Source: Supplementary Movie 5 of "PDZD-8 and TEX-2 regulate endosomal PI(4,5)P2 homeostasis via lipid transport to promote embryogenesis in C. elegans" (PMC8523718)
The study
The authors film one-cell C. elegans embryos and ask how cells control where the membrane lipid PI(4,5)P2 is found. They remove SMP-domain lipid transfer proteins (PDZD-8, TEX-2) and PI(4,5)P2 phosphatases (UNC-26/synaptojanin, OCRL-1), alone or together.

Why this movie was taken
It is a close-up of one PI(4,5)P2-positive vesicle in the cytoplasm of an early embryo that is mutant for unc-26, pdzd-8 and tex-2 and treated with ocrl-1 RNAi. Red is mCherry::PH-PLCδ1, a sensor that binds PI(4,5)P2; green is NMY-2::GFP, non-muscle myosin II. Three panels side by side: red, green, and the two merged. Live spinning disc confocal, one plane, one image every 5 s, 7 frames; the printed number (0 to 30) is time, in seconds. No scale bar is seen in the frames checked; the stated image size is 6.05 x 5.324 µm, which appears to apply to each panel.

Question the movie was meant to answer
How does the myosin signal relate to a single PI(4,5)P2-positive vesicle over time?

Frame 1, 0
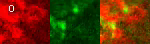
In the one-cell C. elegans embryo, PI(4,5)P2 normally sits mainly in the plasma membrane, where it helps recruit and activate regulators of the actin cortex; non-muscle myosin II (NMY-2) pulls on that actin, gathering into contractile foci. Internal membranes are kept poor in this lipid, in part because phosphatases such as UNC-26 and OCRL-1 remove its 5-phosphate from membrane taken up by endocytosis. PDZD-8 and TEX-2 carry SMP domains, which in other systems move lipids between membranes at contact sites, so they may offer a second route for keeping PI(4,5)P2 levels down. With all four compromised, the lipid can persist on internal membrane, and the test is whether such membrane also gathers myosin as the cortex does. There is precedent: in fly cells lacking OCRL or its partner IPIP27, PI(4,5)P2-rich vacuoles collect actin and Rho1, and myosin was seen on them after IPIP27 loss [PMC6408333].

At this first time point the PH-PLCδ1 sensor reports PI(4,5)P2 in broad patches, which the whole-embryo view of this cell shows to be the edge of a crowd of vesicles in its anterior. At the edge of that crowd one vesicle is faintly outlined, as a weak ring with a dimmer centre. NMY-2 is concentrated in a few submicrometre foci, two of them prominent. One lies beside the faint ring, but the rest of the ring has no myosin above the diffuse cytoplasmic level. Much sensor-rich membrane lacks a focus, so the lipid alone probably does not set where myosin collects.

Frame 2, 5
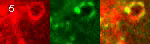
A single vesicle about 2 µm across is now clearly resolved, and its PI(4,5)P2-bearing membrane carries NMY-2. The PH-PLCδ1 sensor traces a nearly closed ring around an interior dark for both markers. Myosin follows the same curve in a broken shell, so it probably lies on the vesicle's cytoplasmic face, as cortical myosin lies beneath the plasma membrane; the two rims have nearly the same radius, so the face itself is not resolved. This is better evidence for a shared membrane than the earlier overlap of patches.

The coat is uneven: the persistent upper focus now abuts one side of the ring, arcs cover other parts, and the sensor-rich lower rim has little myosin. PI(4,5)P2 may therefore permit recruitment, with local actin or its regulators deciding where myosin builds up.

The coat has probably assembled within these 5 s. The faint sensor ring at this site already had about three quarters of its present brightness, yet away from the focus it showed no myosin, so movement into the focal plane would have to reveal myosin far more than lipid to explain the change. The earlier focus may have been a starting point. The other prominent focus has dimmed to faint patches, through disassembly or movement out of plane.

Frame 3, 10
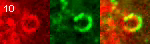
The vesicle now carries more myosin around its rim. NMY-2 forms a bright, nearly continuous arc along one side and onto the lower rim, which was almost bare 5 s ago. The bulky focus at its edge is gone, and shorter segments line the upper rim there, so that cluster may have spread along the membrane. The PH-PLCδ1 ring has not brightened to match, which suggests that myosin is building up on membrane already rich in PI(4,5)P2, probably through local actin assembly or filament growth. Rotation could move the gap, now on the flank, and a different optical section could also change apparent coverage.

The vesicle has travelled roughly 1.7 µm, about 0.3 µm/s, and its coat moved with it, strengthening the case for physical attachment. Cytoplasmic flow or motor transport could drive this. Its diameter is still about 2 µm, so the coat shows no clear constriction. The slight offset between the markers may reflect movement between sequential exposures.

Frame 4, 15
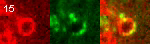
The vesicle is losing part of its myosin coat while keeping its PI(4,5)P2. The PH-PLCδ1 ring is now sharper and nearly complete, yet NMY-2 has thinned to a narrower arc along the far flank and lower rim, leaving most of the upper rim almost bare. Because the lipid ring remains well resolved, simple loss of focus is unlikely to explain this, although rotation or a slightly different section could. PI(4,5)P2 may therefore keep membrane competent to bind the actomyosin machinery, while local filament turnover, probably involving actin and myosin regulators, changes the coat within seconds.

Two joined NMY-2 foci now run outward from the upper rim, the outer one about 0.5 µm beyond the membrane. The upper segments may have bunched and begun to peel away, or a separate cytoplasmic focus may have arrived. The vesicle moved more slowly, roughly 0.1 µm/s, and stayed about 2 µm wide, so the remaining myosin produces no measurable constriction.

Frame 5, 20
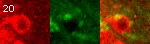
The vesicle has now shed most of its myosin coat while its membrane still carries PI(4,5)P2. The PH-PLCδ1 ring remains about 2 µm wide, but the bright NMY-2 arc of 5 s ago is reduced to a short, faint segment beside the flank. A weak myosin streak extends away from the lower rim, perhaps part of the coat that detached as filaments disassembled. Persistence of the lipid while myosin falls argues that PI(4,5)P2 loss is not needed for uncoating; the actin network or its regulators probably turn over first. The ring is a little dimmer and less crisp, so a changed section could account for some of the loss, but the lumen still excludes NMY-2 sharply, as expected of a section through the vesicle's interior.

One dimmer focus replaces the joined pair and abuts the upper rim, and a faint haze of NMY-2 arcs from it about a micrometre into the cytoplasm. Myosin on this side may therefore be on a filament network that reaches away from the membrane. The vesicle moved about 0.6 µm toward neighbouring sensor-rich membrane, and their signals now join. This could be docking, fusion or simple overlap; the still-distinct interior gives no clear evidence of fusion.

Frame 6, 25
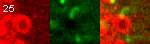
The vesicle is now almost free of myosin along its own membrane, while PI(4,5)P2 remains: the PH-PLCδ1 ring is still closed, bright and about 2 µm wide, but the last flank segment of NMY-2 has gone. This second frame of near-bare membrane makes a passing focus change a weaker explanation and favours real uncoating.

In place of the upper focus and the faint arc beyond it there is a hook about 1.5 µm long, its base touching the rim and its far end curving into the cytoplasm. Myosin probably decorates an actin bundle anchored at, or leaving, the membrane. The vesicle barely moved, so this strand is not visibly propelling it. A separate bright NMY-2 focus has come into view about 3 µm from the vesicle's centre, and the hook's free end curves away from it. The lower streak has mostly given way to a compact focus off the membrane, perhaps by contraction.

The neighbouring sensor-rich membrane now resolves as a second ring with its own dim interior. The two lumens stay separate, which favours apposition over completed fusion.

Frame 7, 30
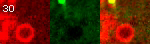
The vesicle has finished shedding its myosin and keeps its PI(4,5)P2. The PH-PLCδ1 ring is crisp and closed, still about 2 µm wide, with no NMY-2 above background along it. Such a sharp ring makes defocus a poor explanation for the missing myosin, and the diffuse cytoplasmic myosin of the embryo has faded too little for bleaching to explain it. The coat peaked near 10 s and was gone about 15 s later, so the lipid outlasts it and is not sufficient to hold myosin there. Probably the underlying actin or its activators turn over, much as cortical foci assemble and disassemble.

The hook has vanished, leaving only a faint haze and a trail below the distant NMY-2 focus, which overlaps sensor signal. That focus was already bright while the hook was intact, so it did not form from it. The strand may have dissolved or left the plane. The compact lower focus has also gone.

The bare vesicle moved about 1 µm, or 0.2 µm/s, so its motion needs no visible coat; flow or microtubule motors could carry it. It has separated from its neighbour, ruling against completed fusion.

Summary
In the early C. elegans embryo, phosphatases and perhaps SMP-domain lipid transfer normally keep PI(4,5)P2 low on internal membranes. With UNC-26, PDZD-8, TEX-2 and OCRL-1 all compromised, a vesicle about 2 µm wide carries the lipid and transiently binds the contractile machinery of the cortex. It lies at the edge of a crowd of PI(4,5)P2-positive vesicles in the anterior of a one-cell embryo, shown whole in Supplementary Movie 4. At 0 s it is only a faint lipid ring, with one NMY-2 focus beside it and no myosin along the rest. By 5 s it has a broken myosin shell, and at 10 s the coat reaches its fullest extent, moving with the vesicle. Myosin retreats to a partial arc by 15 s and a faint segment by 20 s. At 25 s the rim is almost bare, though a hook of myosin touches it, and at 30 s no coat remains. The PI(4,5)P2 ring persists throughout and the vesicle does not measurably constrict. Local actin turnover probably drives coating and uncoating, but actin was not imaged. The neighbouring vesicle touched at 25 s has separated by 30 s, so the two did not fuse in this time. Sizes and speeds carry about 10% uncertainty, because the stated image size and the pixel size of Movie 4 differ by that much.

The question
NMY-2 associates with this PI(4,5)P2-positive vesicle transiently and unevenly. It appears along the lipid ring between 0 and 5 s, covers most of it at 10 s, is partly lost at 15 and 20 s, and is gone from the membrane by 25 to 30 s while the lipid remains. In Movie 4 the same ring stays bare until at least 45 s. PI(4,5)P2 on the membrane is therefore not sufficient to retain myosin. The loss of myosin is clear; cytoplasmic NMY-2 fades only about 4%, so bleaching does not explain it. Arrival is less certain, because the vesicle is faint at 0 s, but lipid was already visible then without matching myosin, which favours assembly over drifting into view already coated. The close-up cannot show that PI(4,5)P2 recruits myosin, or that the mutations cause the coat: it follows one vesicle in one plane for 30 s, with no control or actin marker. In Movie 4, the frames checked of an unc-26; ocrl-1 RNAi embryo that keeps PDZD-8 and TEX-2 show only a few small sensor-positive structures and no such crowd. Fly cells lacking OCRL or IPIP27 also form PI(4,5)P2-rich, actin-coated vacuoles, with myosin seen on them after IPIP27 loss [PMC6408333].

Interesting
First, the PH-PLCδ1 ring is about 30% brighter at 30 s, after uncoating, than at 10 s, and in Movie 4 it stays so to 45 s. Actin regulators might compete with the sensor for PI(4,5)P2, or the coat might limit the lipid. Confidence is low, because the ring was already brighter at 15 s with much of the coat in place, dipped at 20 s, and focus changed too. Z-stacks of many vesicles, aligned to uncoating and including a general membrane marker, would test this.

Second, the coat grows and disperses within about 25 s and unevenly around the rim. In the zygote cortex, myosin foci and active RhoA pulse together, with a myosin period of about 30 s [PMC5354522], so a RhoA-like activator with delayed inhibition could act here. I am moderately sure of the transience and unsure of the mechanism. Faster imaging of active RhoA, F-actin and NMY-2, with RGA-3/4 depletion, would test it and show whether coats recur.

Third, myosin leaves the rim on one side as a structure reaching outward: a joined pair of foci at 15 s, a focus with a faint arc at 20 s and a hook about 1.5 µm long at 25 s, gone at 30 s. It may be an actin bundle on which the coat is released. It is unlikely to contract toward the distant NMY-2 focus, since the hook curves away from that focus, which Movie 4 shows to be bright from 10 s. Confidence is low. Volumetric F-actin imaging and fast myosin inactivation would test it.

